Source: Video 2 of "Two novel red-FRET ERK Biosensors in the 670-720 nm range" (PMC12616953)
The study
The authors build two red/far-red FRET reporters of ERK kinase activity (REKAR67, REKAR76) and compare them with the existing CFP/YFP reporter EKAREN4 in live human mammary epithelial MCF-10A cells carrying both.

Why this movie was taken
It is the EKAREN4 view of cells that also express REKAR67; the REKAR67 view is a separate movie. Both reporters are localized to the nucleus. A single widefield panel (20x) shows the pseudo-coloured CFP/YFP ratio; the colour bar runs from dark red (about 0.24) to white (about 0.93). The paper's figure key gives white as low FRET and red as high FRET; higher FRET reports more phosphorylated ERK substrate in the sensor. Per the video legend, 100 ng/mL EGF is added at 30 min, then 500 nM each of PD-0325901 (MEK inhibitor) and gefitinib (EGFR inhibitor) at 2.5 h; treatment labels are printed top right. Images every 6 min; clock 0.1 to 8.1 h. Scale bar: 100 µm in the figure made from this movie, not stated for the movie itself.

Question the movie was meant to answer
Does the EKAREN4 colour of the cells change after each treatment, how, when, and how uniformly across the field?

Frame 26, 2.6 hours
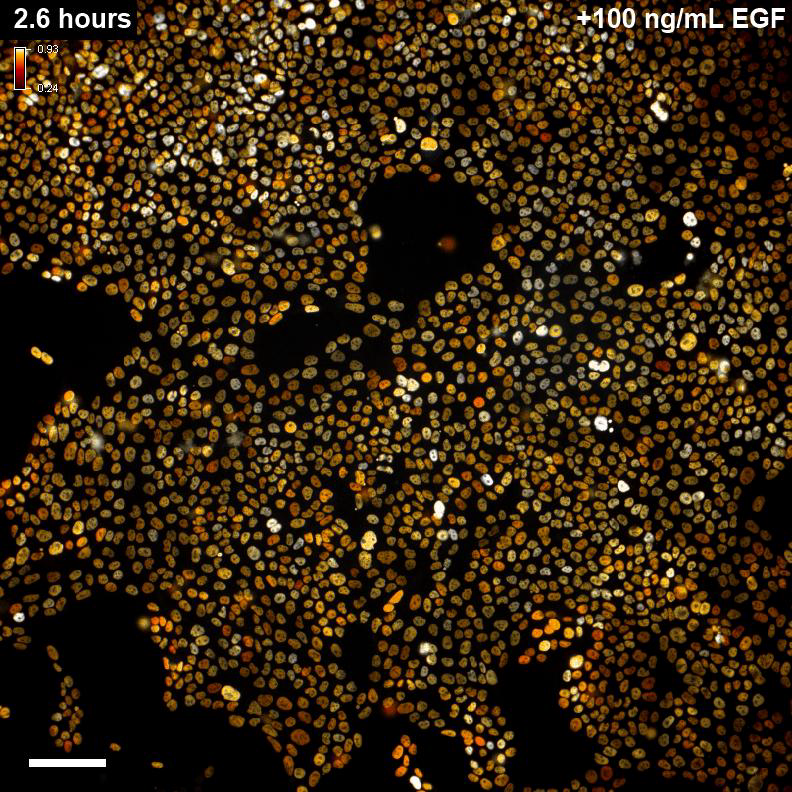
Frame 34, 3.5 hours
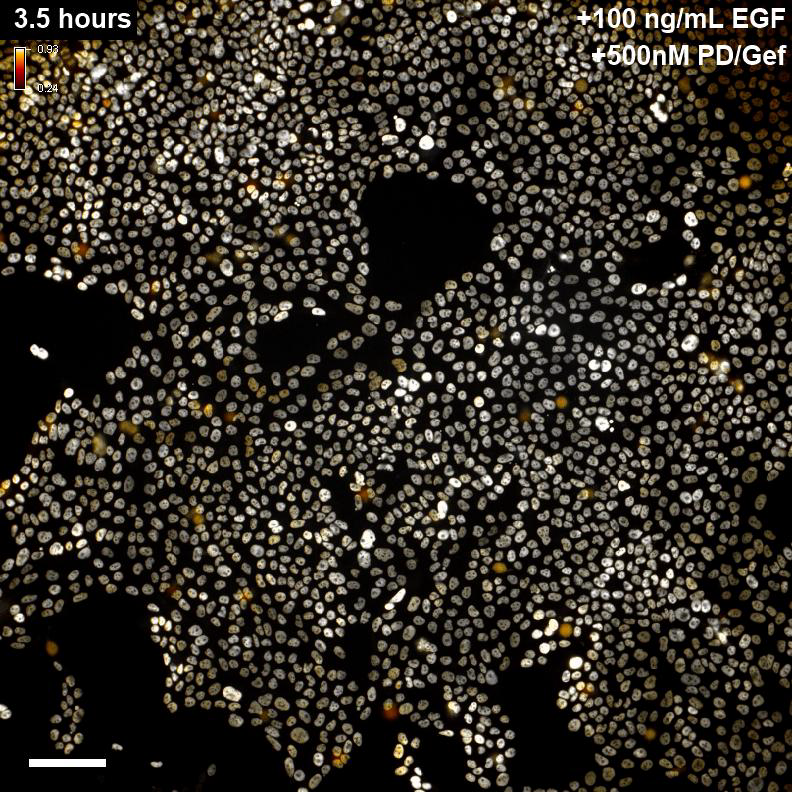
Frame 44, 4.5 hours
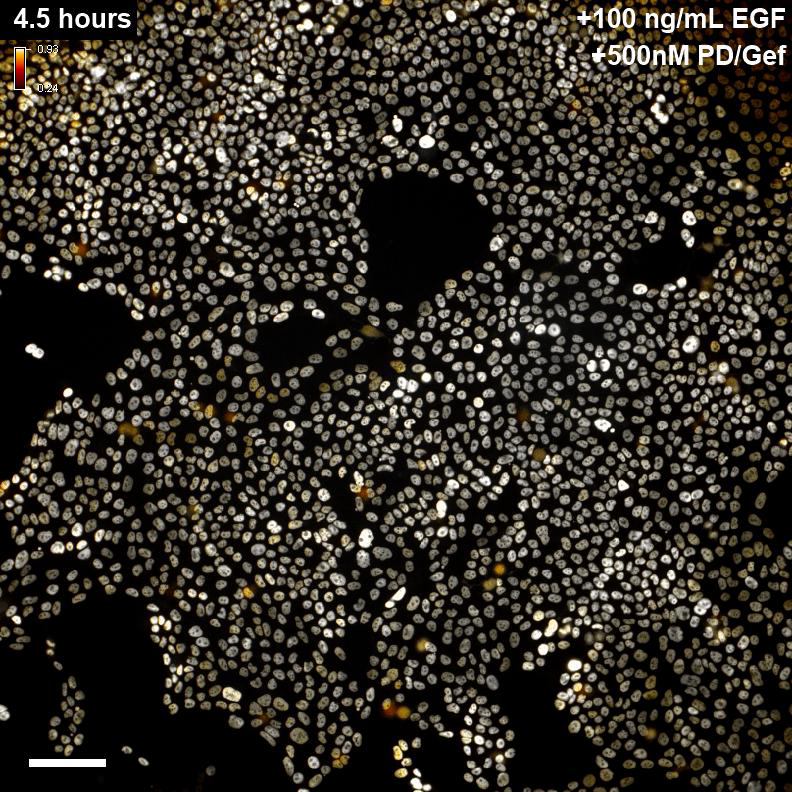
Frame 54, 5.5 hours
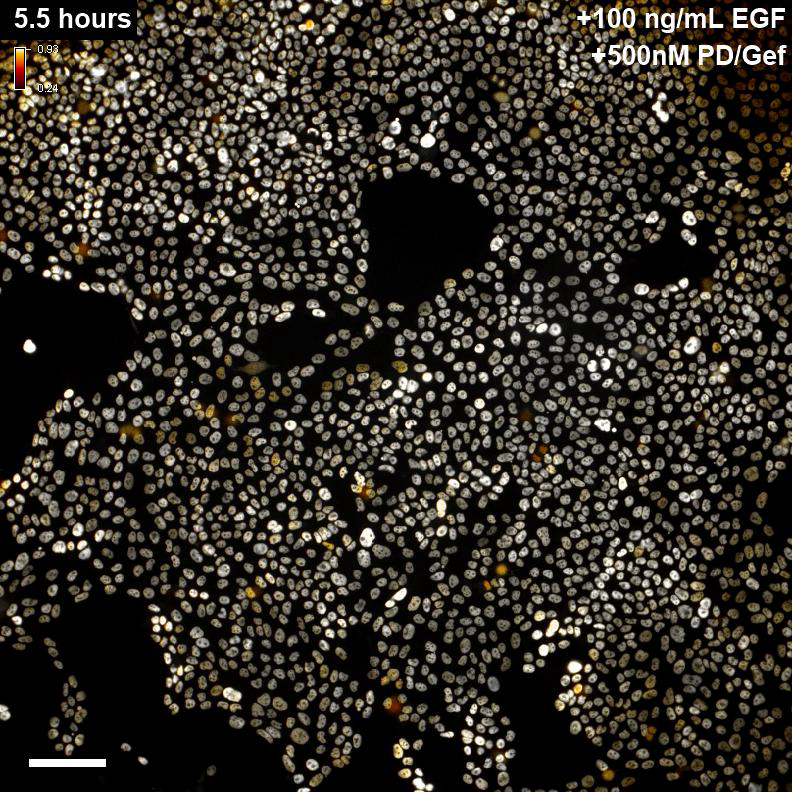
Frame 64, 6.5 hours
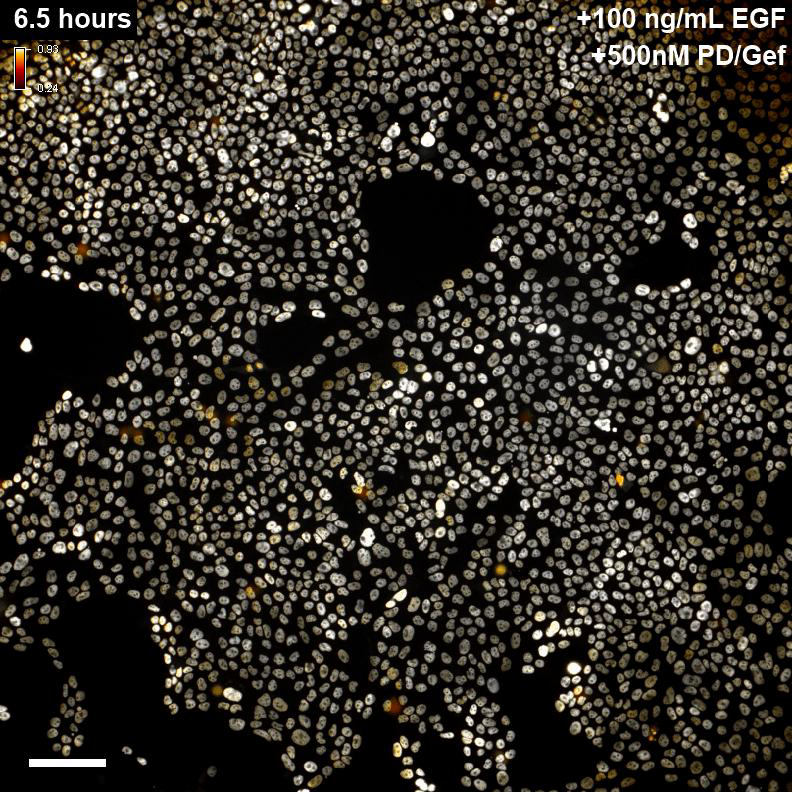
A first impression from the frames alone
Cells leaving mitosis seem to repeat one sequence, with and without the MEK/EGFR block: intermediate FRET when rounded, very low FRET at splitting, then a brief high-FRET phase in the new nuclei. Frames show the division beside the small central gap rounding at intermediate FRET (about 5.5 h), splitting at very low FRET (6.1 h), forming compact higher-FRET daughters (6.5 h), and returning to low FRET by about 7.1 h. The slow lower central division pales at 6.8-6.9 h, and its daughters read high by 7.2-7.5 h. At the upper border of the left gap a rounded body at about 4.9-5.1 h pales, and small higher-FRET nuclei sit there at about 5.8-6.2 h. One similar case appears under EGF: a blurred, very low-FRET body at about 1.9-2.1 h is followed by high-FRET nuclei at nearly the same place at 2.3 h. Established: EKAR-type sensors can be phosphorylated by mitotic CDK1, which could explain the rounded phase. Inference: the rise in daughters comes when CDK1 should be falling and MEK is blocked, so it suggests another proline-directed kinase, low phosphatase activity at mitotic exit, or an optical or concentration effect of small, freshly refilled nuclei. Not every daughter follows: one sister at 4.7-5.1 h stayed low.

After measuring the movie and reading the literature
Some newborn cells briefly light an ERK reporter
With the ERK pathway drug-blocked, dividing cells read high on a cyan/yellow ERK reporter while rounded and reset at splitting, and in 11 of 29 divisions followed the daughters read high again about half an hour later; a red reporter repeats only the daughter phase (5 of 5), and its unphosphorylatable version barely moves (3 of 3).

What cannot be tested here comes first. There are no raw channels, no unphosphorylatable EKAREN4 and no kinase inhibitors beyond the MEK/EGFR block, and the daughter phase could not be measured before or during EGF. The cause is therefore open.

What is seen is a colour sequence around division. After the nucleus disperses, the rounded cell slowly turns yellow to orange, then turns pale within one or two six-minute frames at splitting. Across 29 divisions in three EKAREN4 movies, rounded cells sit at a median -0.078 against neighbours (27 of 29 below -0.03) and splitting cells at -0.007. The EGF peak is about -0.27. The 27 of 29 is biased, because yellow rounded cells helped me recognise divisions.

High-FRET daughters are real but not the rule. In 11 of 29 divisions they turn yellow or orange 24-48 minutes after splitting and then fade; in 18 they change less than 0.03. The first reader's single repeated sequence is right for rounding and splitting, too broad for daughters.

The paired movies separate the two phases. In the same rounded cells REKAR67 shows no rise, and neither does its T/A mutant. This counts against a simple CDK1 reading, because REKAR67 is described as a red-shifted EKAREN4, and leaves an effect peculiar to the cyan/yellow pair about equally likely.

In daughters, REKAR67 follows EKAREN4 in 5 of 5 clear cases with slope 0.54, near the 0.41 set by its EGF response; T/A follows with only 0.08 in 3 of 3. Size is the evidence, not correlation: T/A changes also rank with EKAREN4 (0.79 against 0.88), so a small shape or optical component exists. REKAR76 is nearly flat in two divisions; its weak response at mild activity makes this uninformative. I favour brief phosphorylation of the substrate, at about 0.45. Residual ERK, another kinase and slow phosphatase recovery are untested.

The source does not report this in the text or figures opened. Fig. S1H has one unexplained small EKAREN4 bump after the block, with the T/A sensor flat, not identified as a division. The nearest paper opened, PMC7615346, describes Erk erasure at mitosis and variable reactivation in daughters, 5-45 minutes, in embryos with active Fgf, plus CDK1 cross-talk on an ERK reporter. What remains new is a transient daughter rise with MEK and EGFR blocked. Ponsioen 2021 was not available. The decisive test is division-aligned raw traces with T/A EKAREN4 and with ERK, CDK1 and CDK2 inhibitors.

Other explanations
Optical, concentration or shape effect of compact daughters, about 0.3. For: T/A changes rank with EKAREN4 (0.79), so some such component exists; timing coincides with small nuclei. Against: T/A size is about a seventh of REKAR67's; equally compact daughters stay pale (M2, M7, M8, R19); telophase nuclei just before are near baseline.

Fluorophore-pair effect (pH, background, focus) for the rounded phase, about 0.45. For: REKAR67 and T/A do not show it. Against: ratio flips at anaphase with little brightness change.

Within real phosphorylation, the kinase is not separable: residual ERK (subset, both ERK sensors; but population back at baseline, 0.92); another proline-directed kinase such as CDK2; slow phosphatase recovery. No test of any.

Contamination by neighbours or colour compression, about 0.1 as the main cause: could alter single small nuclei, unlikely to give the aligned time course in three movies.

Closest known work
PMC7615346 (opened, passages read): nearest. In zebrafish and Drosophila embryos Erk activity is extinguished just before mitosis and daughters reactivate with variable kinetics (5-45 min), with sister differences; the unmodified KTR has Cdk1-driven, MEK-independent signal. Same: mitotic reset, variable post-mitotic rise, CDK1 cross-talk. Different: Fgf signalling is active there, in embryos, with a translocation reporter. Left as new: a transient daughter rise in MCF-10A with MEK and EGFR blocked, seen in two FRET sensors.

PMC12616953 (source, opened): same sensors; does not report it.

PMC12706509 (opened, passages): EKAREN5 derivative; no mitotic signal in passages returned.

PMC4337632 (opening seen in search only): ERK bursts and cell division in mouse skin.

Ponsioen 2021 (EKAREN4 source) was not found or read and may show residual mitotic signal.

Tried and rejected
Strict pair-birth detector: missed clear division M1 and gave mostly false hits; replaced by relaxed and smooth-blob detection with visual checks. Rank correlation between reporters: dropped as evidence because the T/A control also correlates. Red values from cells with almost no red signal discarded. T2 duplicated T9 and was dropped. EGF-period detection gave mostly non-divisions and could not be quantified. Videos 7 and 8 not opened (limit of 5).

